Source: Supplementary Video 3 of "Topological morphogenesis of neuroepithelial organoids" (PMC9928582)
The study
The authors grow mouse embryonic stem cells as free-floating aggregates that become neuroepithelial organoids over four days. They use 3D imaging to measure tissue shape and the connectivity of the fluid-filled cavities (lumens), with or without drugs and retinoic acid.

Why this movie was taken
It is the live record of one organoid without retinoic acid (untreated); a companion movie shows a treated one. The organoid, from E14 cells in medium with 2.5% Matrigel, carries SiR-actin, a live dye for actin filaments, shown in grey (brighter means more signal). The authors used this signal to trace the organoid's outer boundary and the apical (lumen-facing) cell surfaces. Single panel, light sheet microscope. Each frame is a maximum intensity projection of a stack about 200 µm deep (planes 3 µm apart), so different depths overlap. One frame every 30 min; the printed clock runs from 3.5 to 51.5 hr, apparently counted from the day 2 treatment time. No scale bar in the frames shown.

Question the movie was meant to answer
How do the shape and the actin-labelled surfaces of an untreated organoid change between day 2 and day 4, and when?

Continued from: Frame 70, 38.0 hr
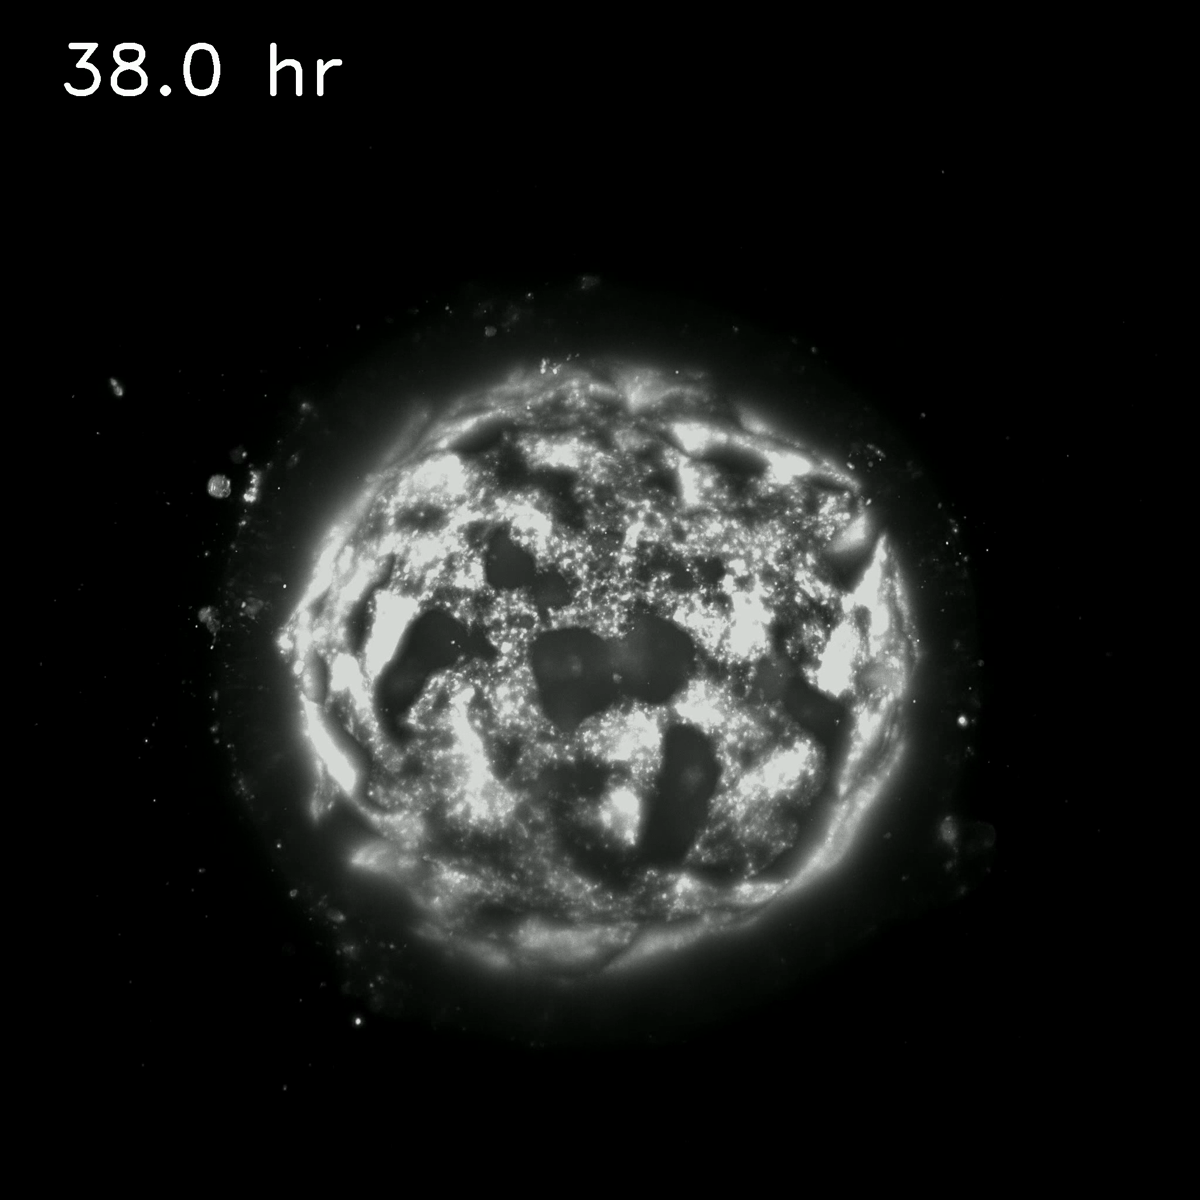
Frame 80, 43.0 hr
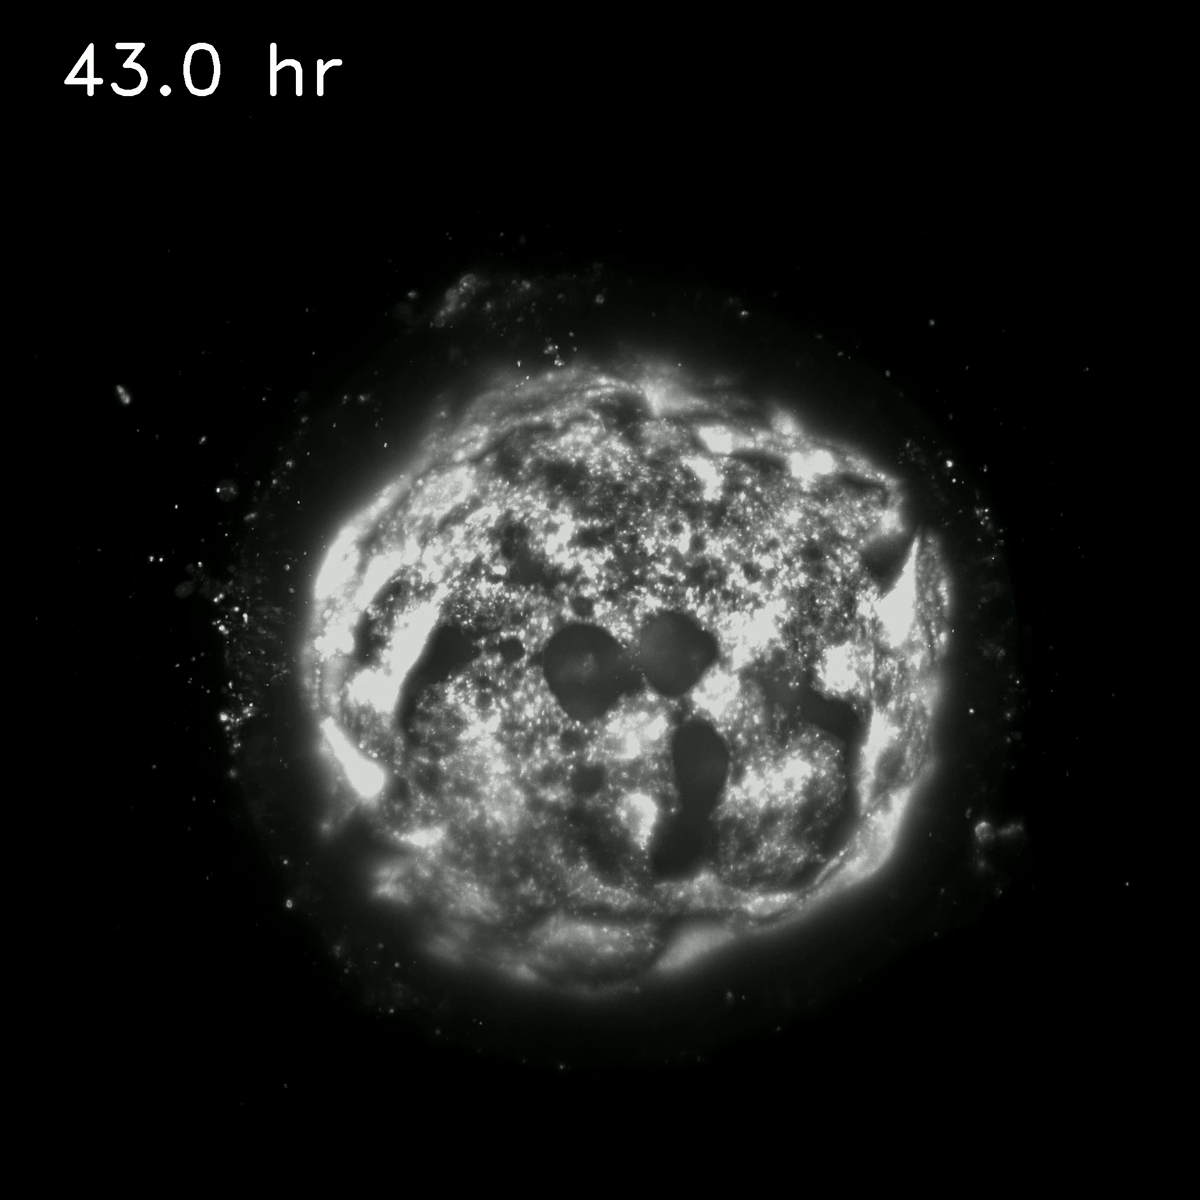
The apical network is closing over the cell groups between its surfaces, and a border I called stable gives way. The large central gap, probably a mass of cell bodies crossing between apical surfaces, narrows at its waist from about 39 hr and is nearly pinched through by 40.5 hr. By 43 hr, thin, granular actin separates two rounded gaps. Apical surfaces spreading in from both sides, perhaps drawn together by actomyosin at their edges, could divide it. The authors' surface tracing also splits this gap in two at about this time, which makes overlap from another depth less likely.

Granular actin also largely covers the upper gap on the side away from the chain, reversing its opening, while the elongated gap on that flank narrows and leaves a small round opening beside it. The bright patches blend into a more even granular field, consistent with apical surface spreading rather than staying concentrated in islands.

The elongated lower gap persists, and so does the cleft in the apical rim beneath the smooth outer layer. The organoid's outer diameter grows by about 4%, and that layer continues to thicken. The apical surfaces look more continuous, but open lumen fusion is still unproven.

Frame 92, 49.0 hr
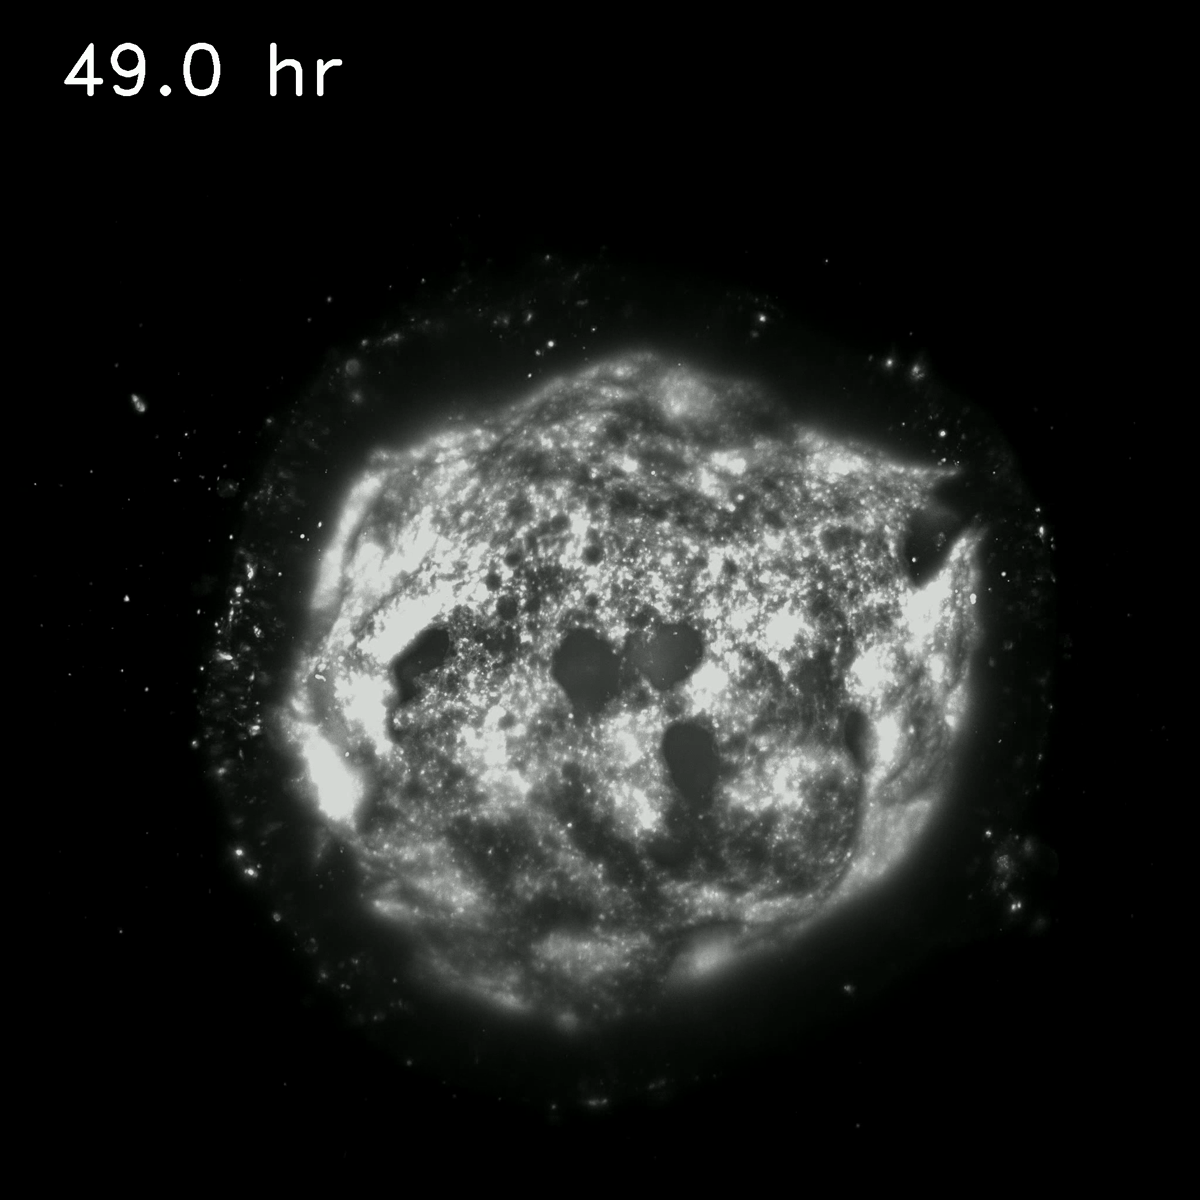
Apical surfaces keep extending over the gaps between them, while the cleft in their rim opens inside an intact outer layer. The elongated lower gap, which had persisted until now, retains its long tail to about 46 hr. Sparse granular actin then covers that tail, leaving a rounded opening by 48 to 49 hr. The gap on the flank opposite the chain shortens, and only a small slit remains of the one on the chain's flank. Apical expansion and cell rearrangement probably close these spaces, although a surface at another depth could hide them.

The two central gaps shrink, the one nearer the chain most, and stay separated by a thin granular bridge, so their division has lasted about six hours.

The cleft widens from about 44.5 hr into a notch between two pointed lips. The dim outer layer still covers both, so the lips are edges or horns of the apical surface drawn out within the tissue, and no break in the organoid's outside is seen. Tension along the apical rim as the overlying tissue expands, or withdrawal of two unjoined apical edges, could explain this. The outer diameter grows by about 5–6%, much the same pace as before, with the outline beginning to bulge near the notch. Whether the notch bounds one lumen or two remains unresolved.

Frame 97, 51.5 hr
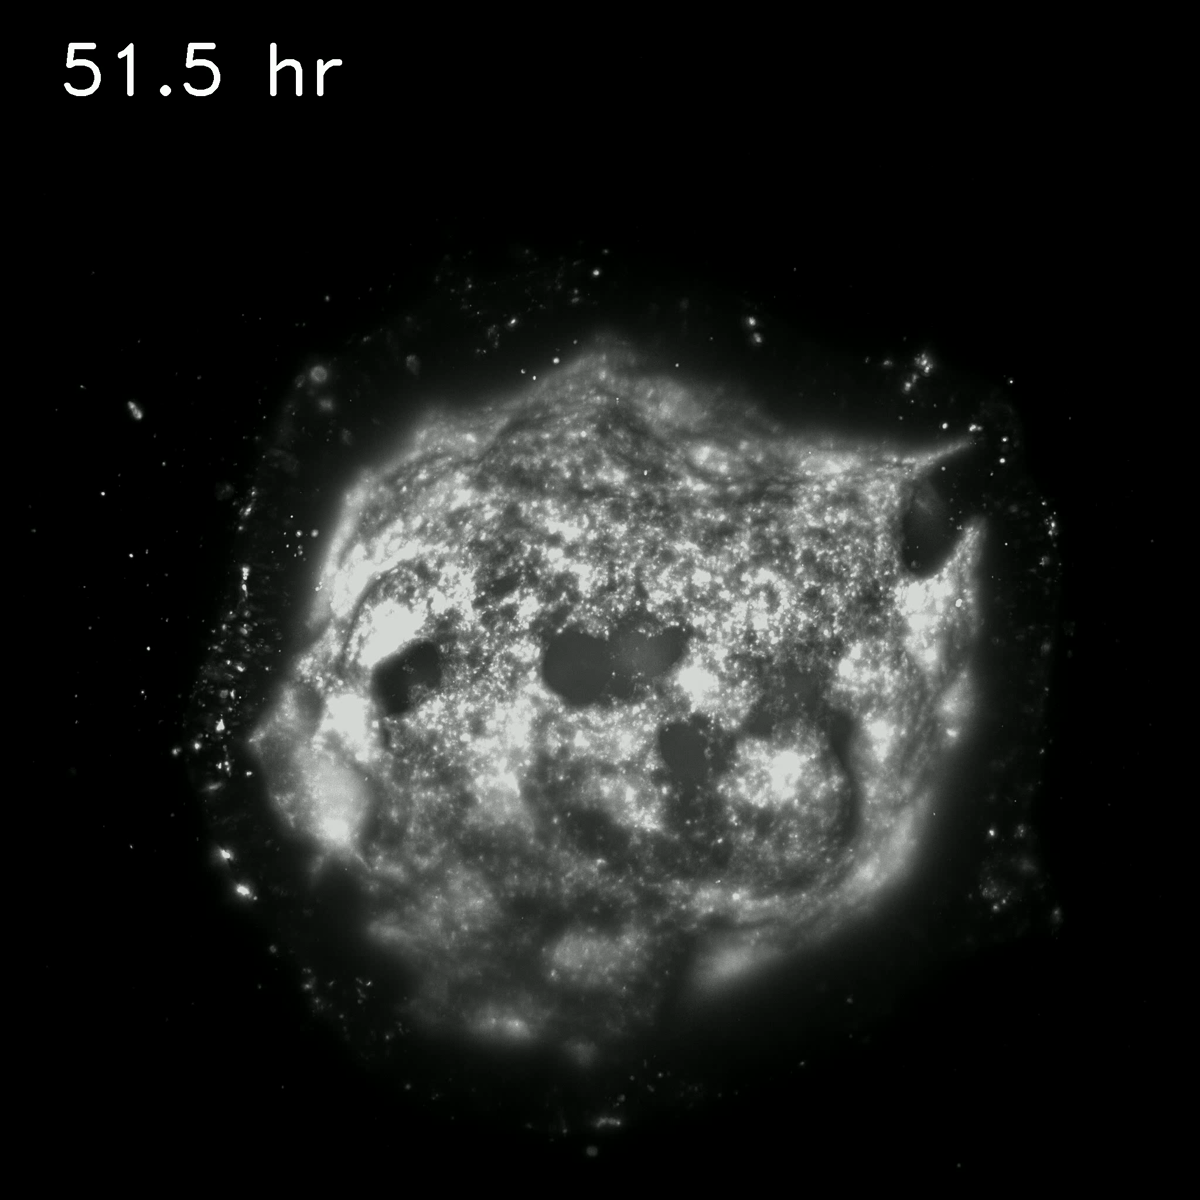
The apical surface draws out into points inside the thick outer layer, while its central gaps rearrange again. The bridge between the two central gaps thins from about 50 hr, and by 51.5 hr only scattered granules cross it. At the same time the gap nearer the chain keeps shrinking and fills with haze. In the authors' tracing of this organoid the smaller gap is nearly or fully covered at the end, while the larger stays open. The bridge has therefore probably shifted or sunk in depth as the smaller gap closed, and the broad gap in the projection need not mean that the surfaces parted. Actin also thins between the central surface and the slit on the chain's flank, while the gap on the opposite flank becomes rounder.

The notch's upper lip lengthens into a thin spike, the upper peak sharpens and a new point forms on the flank opposite the chain. These lie at the apical rim, with weakly labelled tissue beyond them, so direct pulling on outside matrix is an unlikely cause; uneven tension or expansion of that tissue would fit better. The outer boundary itself bulges over the spike and the new point and is less round than before. The actin patch below the new point spreads and dims, perhaps as its cortex relaxes or shifts in depth.

The untreated organoid therefore ends with extensive but still changeable apical surfaces, and lumen fusion remains undemonstrated.

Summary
In untreated aggregates, stem cells polarise in groups and build shared actin-rich apical surfaces, which then enlarge and connect. At 3.5 hr actin is mostly puncta and loose patches. Patches coalesce into many separate domains by 9.5 hr, sharpen by 15.5 hr and form a partly continuous network by 21.5 hr, around smooth gaps that are probably cell bodies. From 21.5 to 29.5 hr the layout holds over each half hour while links form and break over hours. Granular actin then covers many gaps, most clearly from 34 to 49 hr. The central gap divides by about 43 hr, and one half is nearly closed by the end. The bright rim is apical surface: a dim, smooth layer of cells lies outside it throughout. The organoid's outer diameter grows steadily, by about 5–7% every six hours, and this layer nearly doubles in thickness from 15.5 to 51.5 hr. The apical rim widens less, and develops a cleft by 38 hr and pointed projections by the end. Apical growth, junctional tension and cell rearrangement probably drive this, but none was tested. Dye accumulation may contribute to the brightening.

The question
The movie answers most of this. Actin-rich surfaces change from scattered foci (3.5 hr) to separate domains (9.5 to 15.5 hr), a linked network (21.5 and 29.0 hr) and broad granular sheets with few gaps (38.0 to 51.5 hr). The outer boundary, seen only as the dim edge, stays smooth and nearly round as it grows, and bulges mildly after about 46 hr. The apical surface inside it becomes angular and notched from about 30 hr. Connectivity is harder, because a projection overlaps depths. The authors' surface tracing of this organoid supports real joining, going from about 15–19 pieces near 7.5 to 10.5 hr to one piece with nearly all the surface by about 22 hr, but adjoining surfaces need not share open fluid. In epithelial and epiblast spheres, lumens form separately and then fuse (PMC12238380). The companion treated organoid keeps narrower, better separated surfaces and grows a lobed outline, but one organoid of each kind cannot show typical behaviour.

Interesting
1. The outer layer thickens more than the apical surface widens, so the tissue grows largely by building its wall, not by inflating its lumen. Cells may elongate, multiply or stack. Moderate confidence, since rising glow affects the edge, though the tracing agrees. Test with a sparse membrane label, nuclear counts and laminin in 3D.

2. The central gap divides by about 43 hr and looks rejoined in projection at 51.5 hr, yet the traced surface shows its smaller half covered. A fold sinking in depth may mimic a reversal. Moderate confidence. Test with individual optical planes, a luminal tracer and apical ZO-1.

3. The apical cleft widens between pointed lips, one becoming a spike, beneath an unbroken outer layer. Two apical edges may have failed to join and been drawn apart by tissue tension, or the surface may fold. Low confidence on cause. Test with laser cuts at the lips, myosin inhibition and a junction marker.

